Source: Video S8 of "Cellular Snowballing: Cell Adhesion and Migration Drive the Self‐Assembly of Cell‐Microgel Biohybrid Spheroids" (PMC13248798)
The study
The authors mix NIH/3T3 mouse fibroblasts with gelatin methacryloyl (GelMA) microgels, which carry cell-adhesive RGD motifs, and follow the mixtures over time with different microgel sizes, cell numbers and culture vessels.

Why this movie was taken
It is the large-microgel condition (microgels about 152 µm wide; suspended cells about 15 µm) in a geometrically constrained vessel, a low-attachment U-bottom well of a 96-well plate. Companion movies show small or medium microgels, cells alone and microgels alone. By the methods, each well received 200 µL at 600,000 cells per mL with 10 µL per mL of packed large microgels. Left: brightfield. Right: green fluorescence (GFP channel) of the same well; the paper does not clearly say what is labelled green here. Incucyte, 4x objective, one image every 30 min; printed clock (days, hours, minutes) from 0d00h00m to 5d00h30m. Scale bar 1 mm.

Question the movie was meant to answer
How, if at all, do the arrangement, outline and projected size of the cell and microgel mixture change over five days?

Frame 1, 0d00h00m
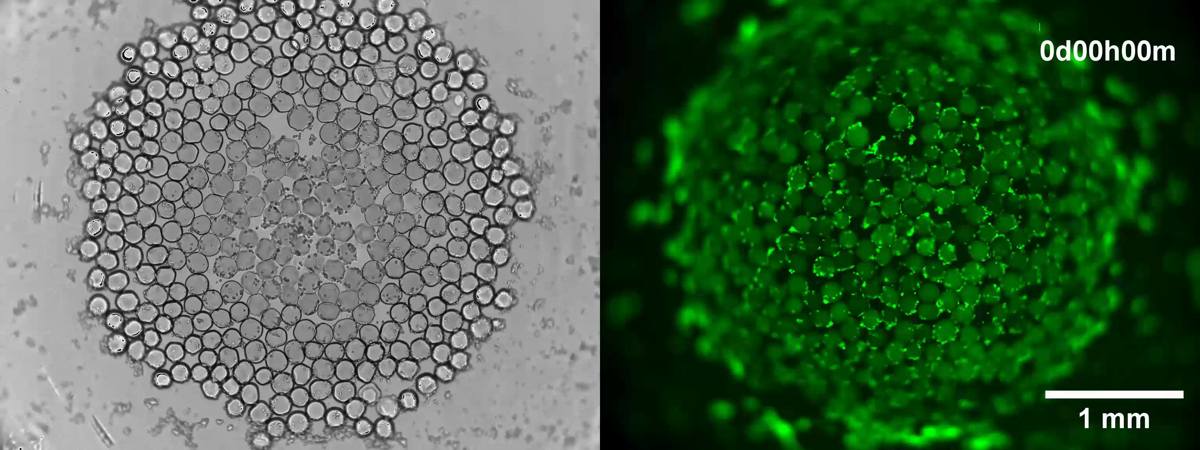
This is a mixture of contractile cells and soft, adhesive beads. NIH/3T3 fibroblasts bind the RGD motifs of GelMA through integrins, then normally spread, link to neighbours and pull through actomyosin. Because the low-attachment wall offers them little grip, the microgels and other cells are their main footholds, and the curved bottom gathers both toward the centre. The experiment asks whether cells only 15 µm wide can bridge and draw together beads ten times their diameter, or whether the pile stays as gravity left it. From the stated doses I estimate about 120,000 cells and several hundred microgels per well.

For now the mixture looks settled but not yet bound into a tissue. The microgels remain separate, round beads in a loose, roughly circular bed over 3 mm across, with open gaps near the centre and a scalloped rim of individual beads. Small bright bodies, probably cells or small clumps, dot the bead surfaces and the spaces between them, while other clumps lie outside the bed. No continuous cell sheet is visible, though contact or early adhesion may already have begun. The beads also glow dimly, so green intensity cannot simply be read as cell number; the blurred rim is probably higher on the curved wall, out of focus.

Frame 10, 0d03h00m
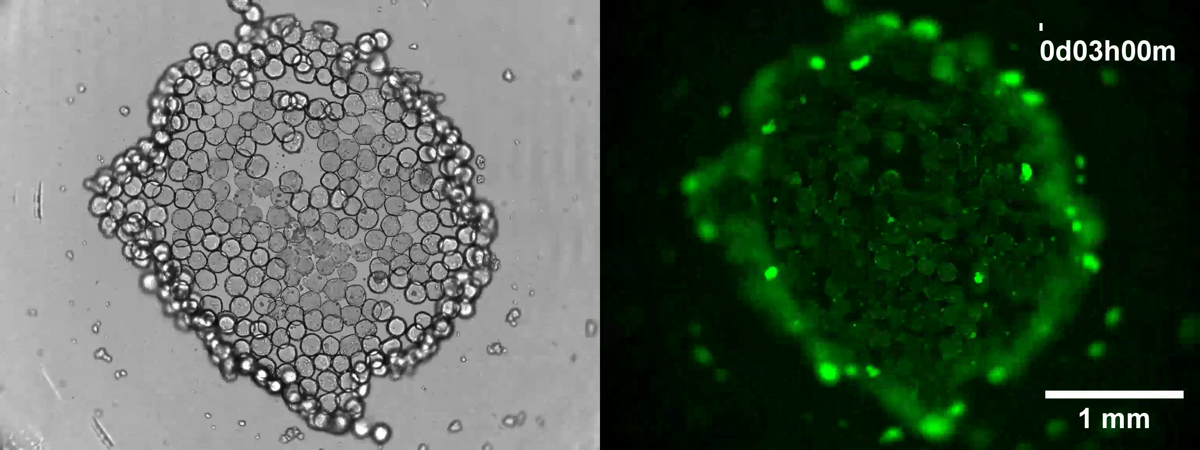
The fibroblasts have probably begun binding the beads into a load-bearing network that pulls its edge inward. The bed changes least in the first half hour, then draws in fastest between about one and two hours and more slowly afterwards; by 3 hours it has lost roughly a quarter of its projected area. Rim beads now overlap in a crowded band, and the round outline has become angular, with fairly straight flanks between protruding corners; its greatest width has fallen from about 3.3 to 3 mm. Sliding down the curved wall explains little of this: in the companion cell-free well, which holds medium beads, the outer beads settle inward by only about 0.06 mm, nearly all in the first half hour. Straightened edges instead suggest tension carried along cell-bridged beads. Spreading and actomyosin pulling within hours fit fibroblasts on RGD.

Compaction is uneven: interior beads remain mostly separate and gaps persist or widen near the top, as if the rim tightens before the core. Outside, scattered cells become fewer, more compact clumps, so cell–cell adhesion is probably also at work. Green falls by about half over the interior beads while the rim stays as bright, and clumps in the companion cells-only well brighten over the same hours. Bleaching or label loss is therefore unlikely; cells flattening or gathering elsewhere could explain it, and it does not show cell death.

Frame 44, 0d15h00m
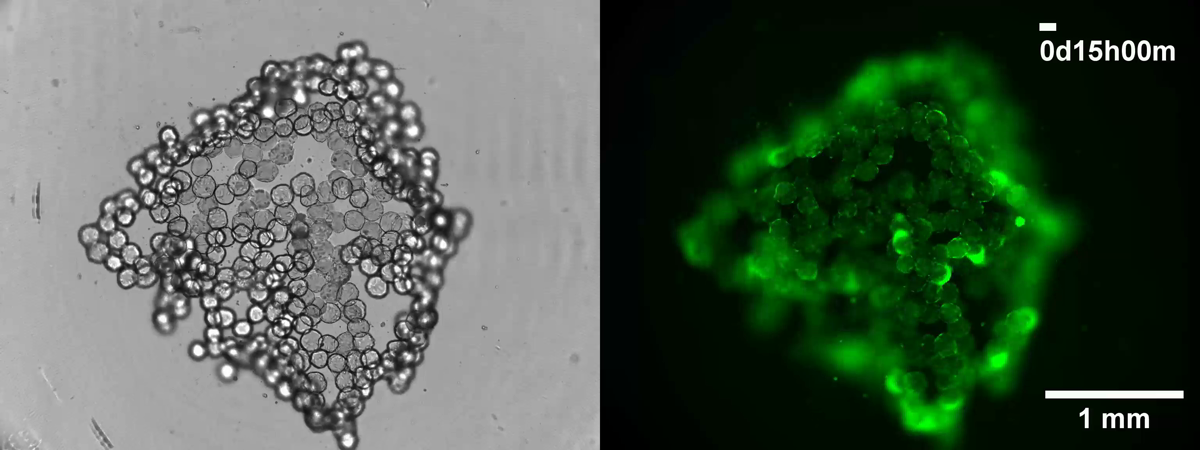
The fibroblasts now hold the beads as a tensed but unevenly connected network that contracts in local steps rather than as one uniform ring. The lower-left flank buckles inward first, by about 5 hours, then partly loosens into bead strands with gaps, and the projected area hardly changes between about 4 and 8 hours. The top rim then draws in, mainly between 8 and 12 hours, and net shrinkage resumes. As the top comes down, the left and right corners swing outward by roughly 0.1 mm; the right one returns by about 14 hours as the apex moves back out slightly, so pull in one direction is partly paid for by bulging in another. The bed becomes kite-shaped: its height falls from over 3 to about 2.9 mm, while its width ends only slightly smaller. Corners may be heavy bead clusters or weak wall contacts that resist pulling.

Cell clumps also spread onto the beads. Compact bright clumps beside interior beads flatten into crescent caps over several hours, as expected if integrin adhesion to RGD outcompetes cell–cell cohesion. Nearly all outlying clumps disappear; some join the bed. Green begins to recover at the rim and bead surfaces, again arguing against bleaching or label loss; spreading, growth or bead stacking could contribute.

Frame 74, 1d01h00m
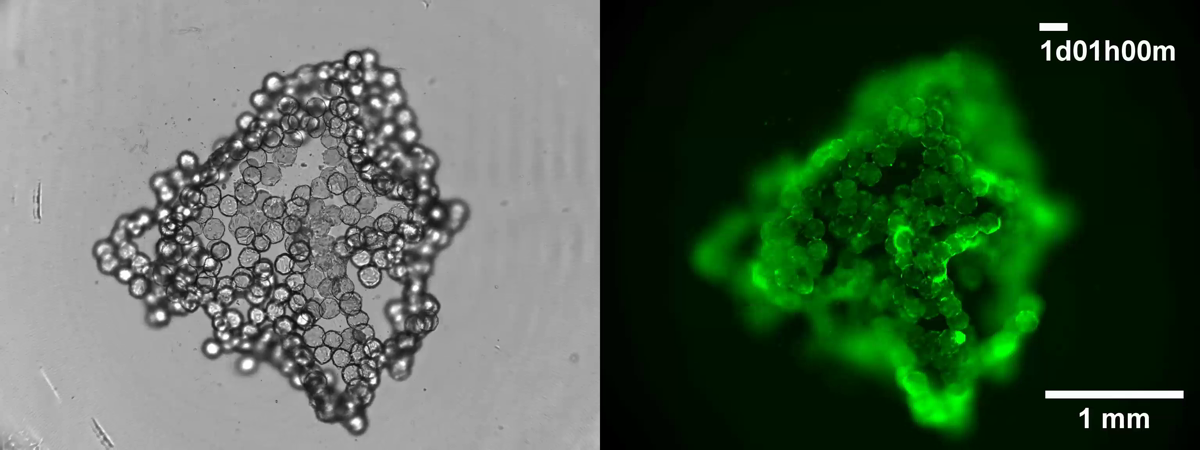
The fibroblast–bead network is still tightening, and load now reaches parts that had resisted. The left corner holds until about 20 hours, then moves steadily inward, while the bottom tip retreats more gradually; the right corner stays nearly fixed. Width falls from about 2.85 to 2.7 mm and height from nearly 3 to 2.8 mm. The upper-left flank bows inward and beads behind the left corner gather into a dense cluster, so its earlier stillness was not permanent anchorage. More cell bridges, or loss of a weak wall contact, could explain the delayed yield.

Inside, cells increasingly join neighbouring beads. Separate crescents right of centre link between about 16 and 20 hours into a bright band that follows several beads and crosses their junctions with a smooth concave edge. That shape suggests a multicellular bridge under actomyosin tension. Yet the upper gap remains, probably because coverage is still patchy and 15 µm cells cannot readily span wide bead-free spaces.

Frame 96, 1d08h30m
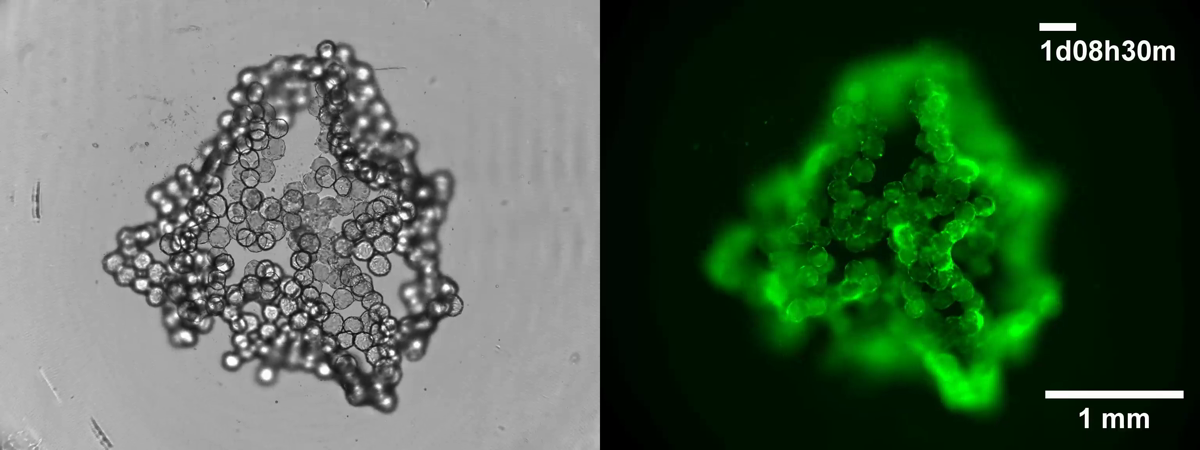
The fibroblasts have now coupled the beads well enough that much of the network turns as one body while it keeps shrinking. The top drifts left, the left corner slightly down, the bottom tip right and up, and the right corner up and inward. This counterclockwise turn of roughly 5–10° is gradual at first and fastest after about 1d07h. Marks on the well stay put, so the plate did not rotate. Uneven pulling, or slipping of the last weak wall contacts, probably creates the torque; the right corner was therefore not permanently anchored either.

Net compaction is slow, with width and height each falling about 0.1 mm. Local contraction still redistributes beads: lower-left interior beads cluster while a gap opens between them and the centre, and the lower-right strand swings outward. The central cell bridge keeps its smooth concave edge throughout, consistent with sustained tension, while a compact clump on the strand below it flattens into a crescent, probably by continued spreading.

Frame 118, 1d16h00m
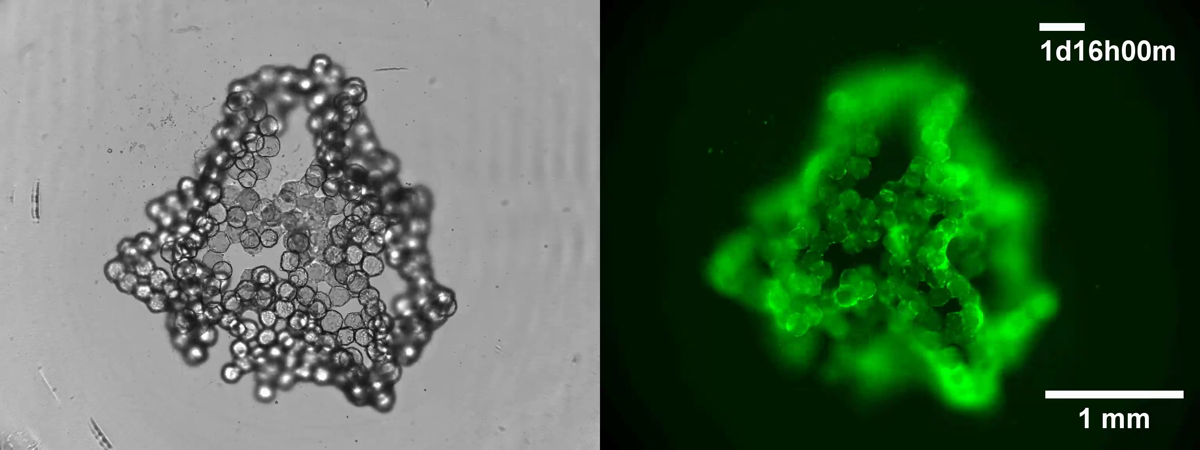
The fibroblast–bead network has largely stopped turning and contracts slowly until its rim suddenly gives way at the end. For most of the interval the upper-right shoulder draws in gradually, the left corner barely moves, and the bottom tip first rises by almost 0.1 mm. In the last half hour the top and right flank then drop by about 0.06 mm and the bottom by about 0.04 mm, while the core moves by less than 0.01 mm. The rim beads are therefore linked well enough to slip together over a core that stays put, and part of the top's inward movement is slip, not steady pulling. Over the whole interval height falls about 0.1 mm and width somewhat less.

The bead strand beside the upper gap keeps its lower end in place as its upper end swings outward, so strand and rim converge and overlap. The strand also loses focus while central beads stay fairly sharp, which suggests local tilting or lifting out of plane. Actomyosin pulling across rim beads could stack them this way; sliding down the curved wall could help. Some of the lost projected area may therefore be stacking rather than tighter packing.

The central bridge keeps its concave edge as the pocket beside it narrows. The upper and left-central gaps stay open, so cells still have not closed wide bead-free spaces.

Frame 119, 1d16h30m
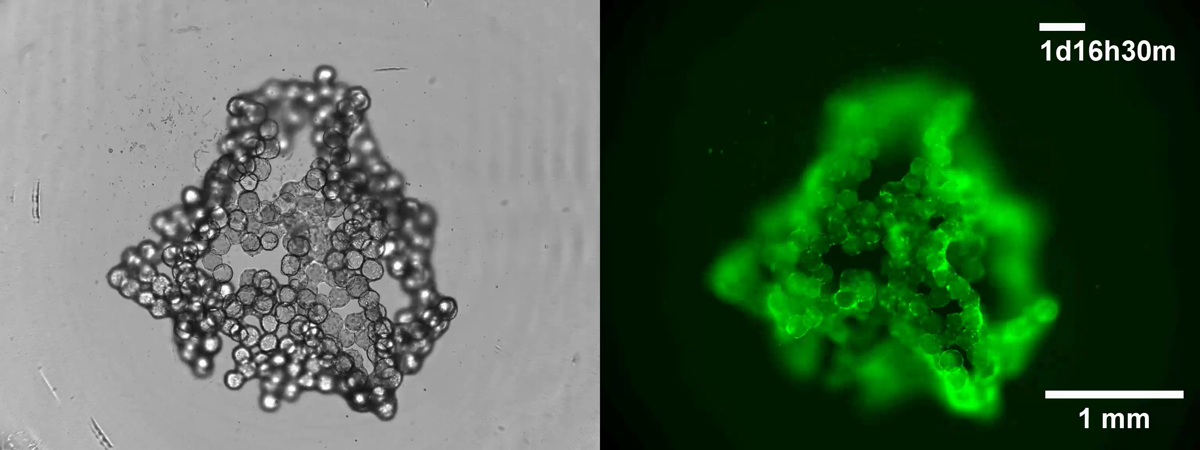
The fibroblasts now hold the rim together well enough that it shifts as a linked body over a nearly stationary core. In half an hour the top moves inward by almost 0.1 mm, while the left and right corners and bottom tip move roughly half as far in the same direction. Because the bottom moves outward as the top moves in, height and width barely change: this is mostly repositioning, not net contraction.

The upper-left beads beside the gap blur while central beads stay sharp, and the top rim encroaches slightly on the gap. A cup-shaped network tilting or slipping on the curved wall would explain this, probably after uneven pulling or loss of a weak contact; a disturbance of the well is also possible. The central bridge keeps its concave edge, so cell-bead links there survive the shift.

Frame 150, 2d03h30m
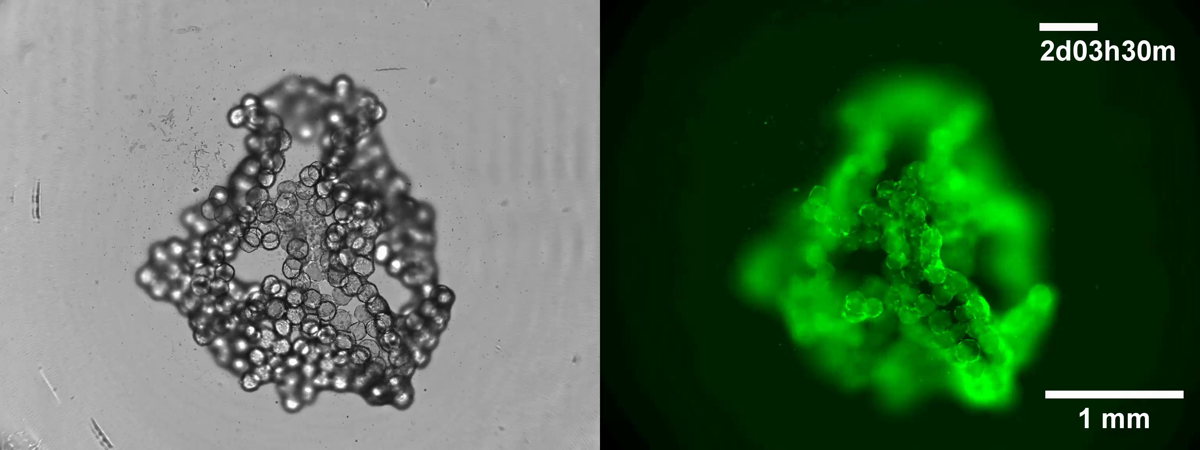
The fibroblasts resume net contraction, mainly by pulling in the left side of the bead network. Until about 1d22h the left corner holds while the right corner draws in slightly; then the left corner moves inward by about 0.15 mm. Over the interval, width falls from about 2.5 to 2.3 mm, and height by roughly 0.1 mm. The top, right corner and bottom tip also shift toward the right late on, so slipping of the tensed shell on the curved wall probably accompanies shortening.

The core stays nearly in place as the left flank closes in. Lower-left beads lose focus, but a neighbouring pair coated with bright cells stays sharp, suggesting that the flank is lifting or stacking instead of only packing sideways. The central bridge survives, though its concave edge straightens as its beads line up, consistent with cells still pulling them together. The upper and left-central gaps remain open, so compaction is still incomplete.

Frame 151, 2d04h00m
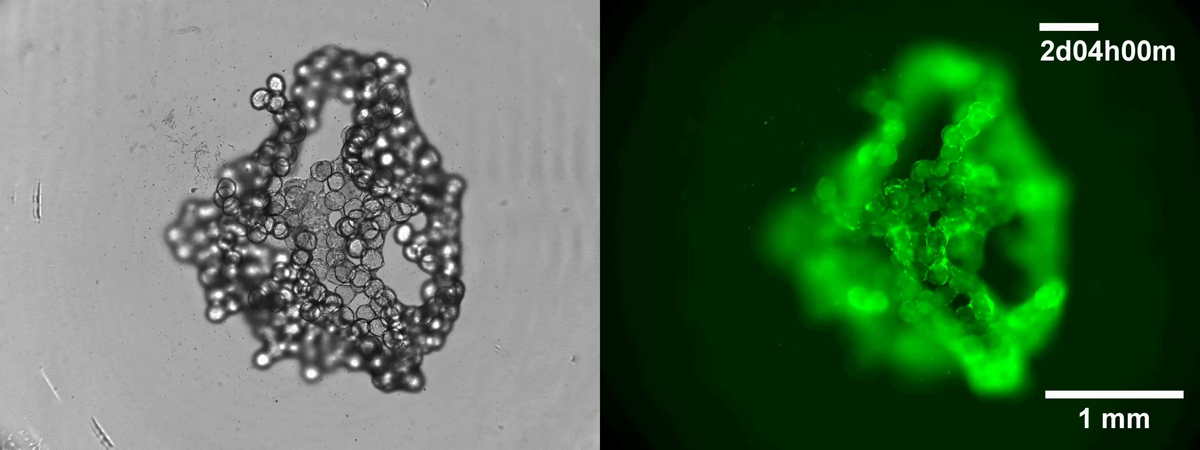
The fibroblast–bead network abruptly shifts and tilts as a linked shell, too far in half an hour to be explained by its usual slow contraction. The top moves outward by about 0.2 mm and the bottom follows inward, so height rises slightly. The left corner moves inward by about 0.2 mm and the right corner shifts a little outward, cutting width to about 2.15 mm. A tensed cup slipping or rolling on the low-attachment wall is likely, though plate disturbance is possible.

Focus supports tilting: the strand beside the upper gap becomes sharp as the lower-left bead pair blurs. The left-central gap disappears beneath overlapping beads, while the right-hand gap widens, so part of the lost width is folding.

The refocused strand shows cells lining successive beads with smooth concave edges at their junctions. Cell links there and in the central bridge survive the move, evidence of a durable network that is still flexible between its parts.

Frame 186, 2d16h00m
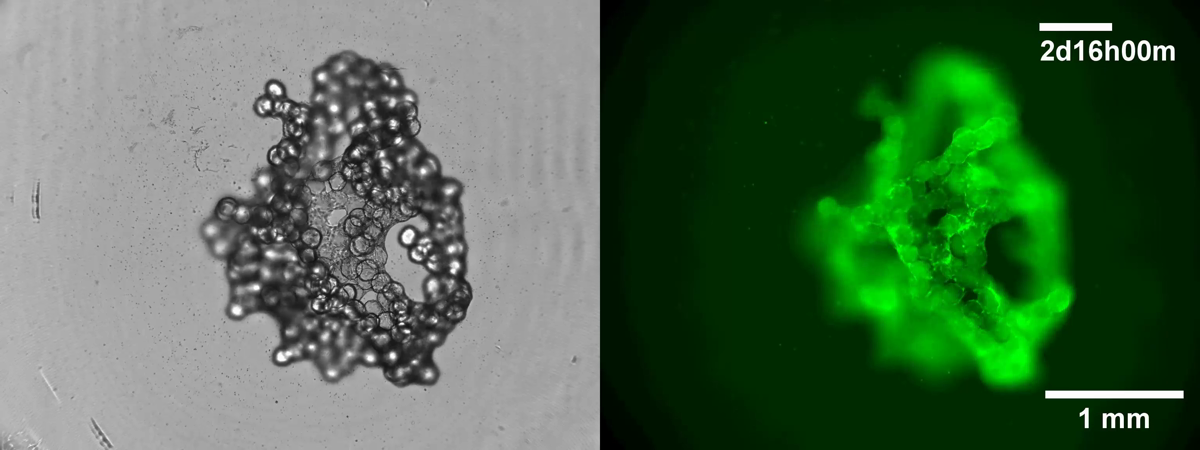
The fibroblasts return to slow, mostly inward contraction, and the network keeps the pose it took after the abrupt tilt instead of springing back. The left corner retreats by about 0.25 mm, modestly at first and mainly between about 2d08h and 2d14h, while the right side barely moves. Width falls to about 1.95 mm and height only slightly, to about 2.4 mm.

Part of this loss is again folding: out-of-focus beads progressively cover the upper gap in brightfield, mostly by about 2d12h, yet a dim slot persists there in green. That suggests the rim is leaning over the gap rather than cells filling it. The right-hand gap stays open.

Along the core's left margin, bright cells on separate beads come to form a nearly continuous, fairly straight band, as expected for a tensed multicellular cable, though refocusing may exaggerate it. A small core hole also becomes clearer while neighbouring links hold, so tension is probably still unevenly distributed.

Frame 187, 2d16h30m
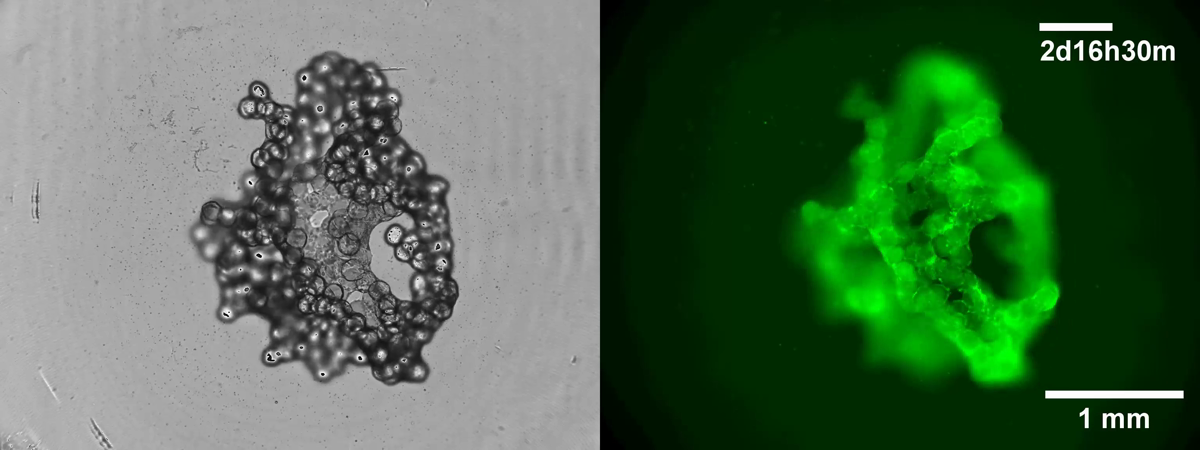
The fibroblasts now hold the beads together well enough that the whole body, core included, slides sideways almost as one piece. In half an hour the core's cell-lined left margin, its small hole and the right-hand gap's inner edge move left by about 0.13 mm, and the top, right flank and bottom tip by about 0.07–0.1 mm, while marks on the well stay put. Width and height barely change, so this is repositioning, not contraction. At 1d16h30m, by contrast, the rim shifted over a nearly stationary core.

Loss of a last weak contact under uneven actomyosin tension, or a disturbance of the well, could cause such a sudden slip. The image of the companion small-microgel well also changes abruptly at this clock time, so a disturbance shared by both wells is a serious possibility here. Bead focus also changes across the brightfield, so new bead texture is not evidence of cell change.

The cable-like margin, central cell links and bead-lined upper strand all survive. The right-hand gap and small core holes stay open, so moving the body has not closed it.

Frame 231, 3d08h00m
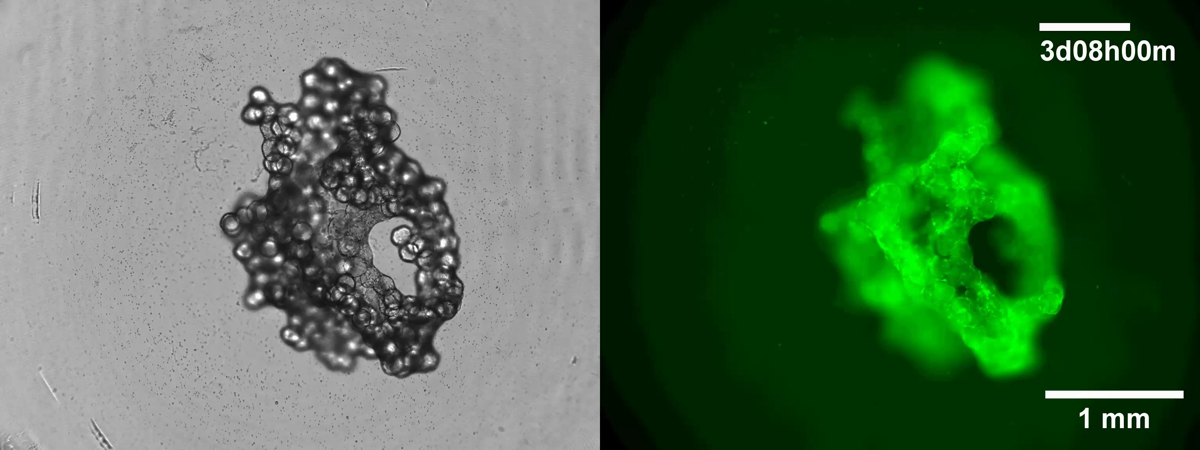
The fibroblasts settle back into gradual inward pulling, with no further sudden slip. The left corner and lower-left flank creep inward by about 0.15–0.2 mm, fairly steadily after about 2d19h, while the top and right side barely move and the bottom tip rises slightly. Width falls from about 1.9 to 1.75 mm and height from about 2.4 to 2.3 mm.

The core itself also tightens. Its lower hole shrinks in both channels, as expected when cells on the surrounding beads pull them together. The upper core hole disappears in brightfield but remains dim in green, so it is probably mostly covered by the leaning left flank. The core's left margin changes from a chain of cell-outlined beads into a broader, nearly continuous bright band from about 3d02h, consistent with denser coverage by spreading or dividing cells, though overlapping bead layers could add to it.

The right-hand gap stays open with a smooth curved edge, so contraction remains strongly one-sided.

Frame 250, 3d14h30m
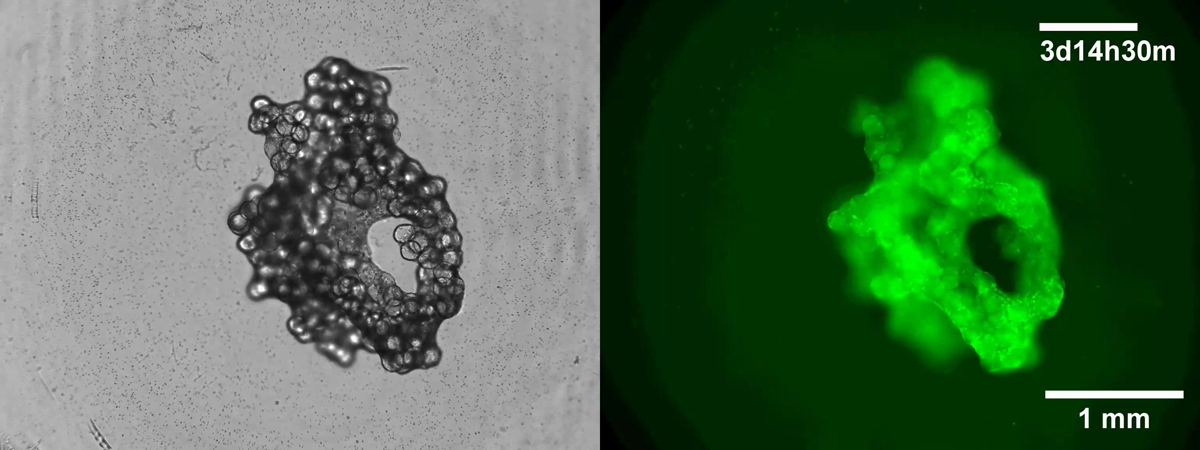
The fibroblasts keep the bead network under tension, but its net contraction has slowed to a creep. The left corner moves inward by only about 0.05 mm, mostly after about 3d11h, and the small upper-left bead strand follows slightly, while the top and right side stay nearly fixed. Width falls to about 1.7 mm and height barely changes. Tight packing, stiffness of the loaded beads, or a balance between cell pull and bead resistance could explain the slowdown; the frames cannot choose among them.

Cells outline the left corner, right rim and upper strand more clearly as the core's left margin blurs. Marks on the well change focus too, so this is partly focal drift, perhaps with tilting, and the small lower hole's fading is not secure evidence of closure. The broad left-margin band I linked to denser coverage may likewise owe more to defocus.

The right-hand gap keeps its size and smooth edge, so cells still are not closing it.

